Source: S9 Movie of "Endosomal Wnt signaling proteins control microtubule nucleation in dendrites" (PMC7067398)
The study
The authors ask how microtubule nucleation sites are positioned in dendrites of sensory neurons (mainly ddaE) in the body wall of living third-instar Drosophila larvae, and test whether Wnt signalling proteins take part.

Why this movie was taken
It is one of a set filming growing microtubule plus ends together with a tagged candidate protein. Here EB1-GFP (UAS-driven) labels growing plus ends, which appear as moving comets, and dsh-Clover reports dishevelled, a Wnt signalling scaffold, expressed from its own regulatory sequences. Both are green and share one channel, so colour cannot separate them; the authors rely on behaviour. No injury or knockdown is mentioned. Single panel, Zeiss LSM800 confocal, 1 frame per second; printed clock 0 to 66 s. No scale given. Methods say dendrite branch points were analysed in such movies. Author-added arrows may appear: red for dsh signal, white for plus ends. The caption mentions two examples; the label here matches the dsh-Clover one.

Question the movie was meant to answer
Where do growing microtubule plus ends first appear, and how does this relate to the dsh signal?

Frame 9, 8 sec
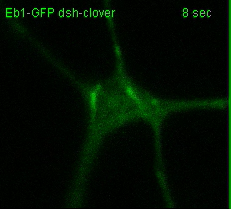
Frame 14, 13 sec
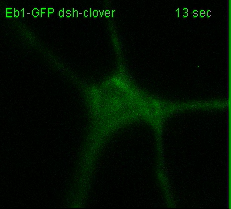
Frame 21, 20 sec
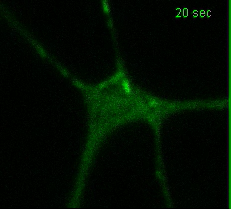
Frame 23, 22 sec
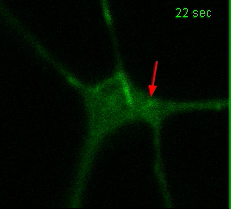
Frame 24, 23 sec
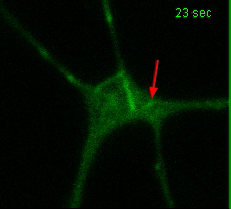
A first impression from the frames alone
Candidate dishevelled spot creeps into the junction, parks, and a comet then starts where it parked and grows back outward. Seen: a compact spot lies near the side process's mouth in early frames, sits slightly deeper in the junction by about 25-26 s, and holds there to about 32 s. At 33 s a streak appears at that position, and its signal later moves back toward and into the side process. The concave lower wall stays put, so field drift does not explain the creep. Inference: a mobile dishevelled carrier, perhaps an endosome, may become nucleation-competent only after it is captured at one place, so parking would be the step before nucleation. A slow or paused plus end that is later rescued would look much the same, and the shared channel cannot exclude it.

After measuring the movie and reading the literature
A spot moves, stops, starts a comet, vanishes
In one event at one fly nerve-cell branch point, a small glowing spot drifts inward unevenly, holds still for about nine seconds, then a growing microtubule end appears there and the spot is no longer seen, but one colour and one event cannot show what the spot is or that stopping permits growth.

What decides this finding could not be tested: dsh and EB1 share one colour here, and only one dsh-Clover movie was supplied, so neither the spot's identity nor the rate of comet starts at moving against still spots can be measured. What follows rests on one event.

At the mouth of the right-hand process a compact green spot is visible for about thirty seconds before a growing microtubule end appears there. Its net inward movement, the hold and the place where the comet starts are confirmed. The cell shifts by about one pixel while the spot travels about ten.

The movement is not a steady creep. The spot moves in over frames 4-13, is about seven pixels further out by frame 16 and brighter, then moves in again until frame 25. It holds to frame 33. This could be one vesicle reversing or two objects in turn.

The streak, from frame 34, covers the held site and opens at both ends before its outer part runs into the process at about four pixels per second. Two diverging ends, or one comet tilted through focus, could give this. Afterwards no spot is found at the site, even in sharp late frames. That counts against a lasting endosome: labelled puncta remain after their comets in 5 of 5 comparison movies. The rival that the spot was EB1 on a stalled plus end therefore stays strong. Most comparison puncta are overexpressed and larger, so a small carrier that was pulled away or dispersed is also possible.

Is stopping a step before nucleation? The evidence does not reach that. The full sequence repeats in 0 of 5 movies. In the tracked windows of S8 and S13 the nucleating puncta are still anyway, so a comet from a still punctum is expected. S4 gives one partial echo: a Rab5 spot steps in from a neck, waits about thirteen seconds, and a comet starts, but its neighbour also shifts a few pixels.

The paper shows this event in Fig 6F from 26 s, after the movement is over. It reports initiation from dsh puncta and an endosome pulled along after initiation; earlier motion, hold and loss are not in what I read. A later paper describes moving and stationary clathrin puncta at these branch points, and worm nucleating endosomes move with pauses.

Verdict: one real event, irregular motion then a hold then a comet start; identity unresolved, causal parking unsupported.

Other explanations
(1) The spot is EB1 on a slow or paused plus end, or on a short microtubule, later released or rescued: about 35%. For: same channel; no spot after the comet leaves; it lies on the comet's path; the paper concedes that new comets can be catastrophe rescue. Against: about 30 s of roundish signal with an inward-outward-inward path is odd for one growing end. Not excluded.
(2) Parking or capture makes a dsh carrier nucleation-competent (first reader): about 7%. For: order of events here (1 of 1) and partly in S4. Against: no moving-spot denominator; stillness is the usual state in S8 and S13.
(3) Two unrelated objects, one creeping in to frame 13 and another from 15-16: about 10% as the main story, compatible with the others. For: abrupt outward jump and gain in brightness; a weak second peak (15, at noise level) at (158,102) in frame 12. Against: no frame shows two clear spots.
(4) Drift, focus or display artefact: about 3%. Drift is about 1 px. Focus changes explain dim frames, not 10 px of travel.

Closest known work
Nearest: PMC7067398 (opened), the source: same event reported as initiation from a dsh punctum; motion beforehand, hold and loss of the spot not described in what I read. PMC11703082 (opened in passages): branch points hold large stationary clathrin puncta plus dim, highly dynamic ones that exchange with them, so moving and still endocytic spots are known there; the passages do not tie stillness to comet starts. PMC7375809 (opened in passages): C. elegans dendritic-tip RAB-11/gamma-TuRC clusters move with pauses, and plus-end pauses of about 10 s are related to RAB-11 movement; different animal, marker and place, and it also supports the paused plus-end rival. Searches 28, 29, 30, 31 and 34 gave nothing closer (titles and abstracts only). Left as new: the uneven path, the 9 s hold, the two-way opening and the loss of the spot, in one event.

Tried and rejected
Drift and wall movement: rejected. Noise or texture: rejected for the track, though single dim frames are near background. Smooth one-way creep: rejected, outward jump at frames 13-16. Purely outward streak: rejected, the inner end also extends; one comet tilted through focus could still look like this. Focus loss as the only cause of the missing spot: unlikely, sharp frames 61-67 lack it. General creep-and-park rule: not supported by S8 and S13. Limits of my own measures: one-Gaussian fits failed in several frames, so linked band-pass centroids were used; the 40% edge measure jumps after frame 37, so only frames 33-37 were used; in automatic S12 tracking the strongest detections were burnt-in scale bar, and only the track at the real punctum (116,125) was kept; long S8 tracks hopped between puncta, so the relative track of a check was used; S5 tracking crashed, so S5 persistence is by eye.

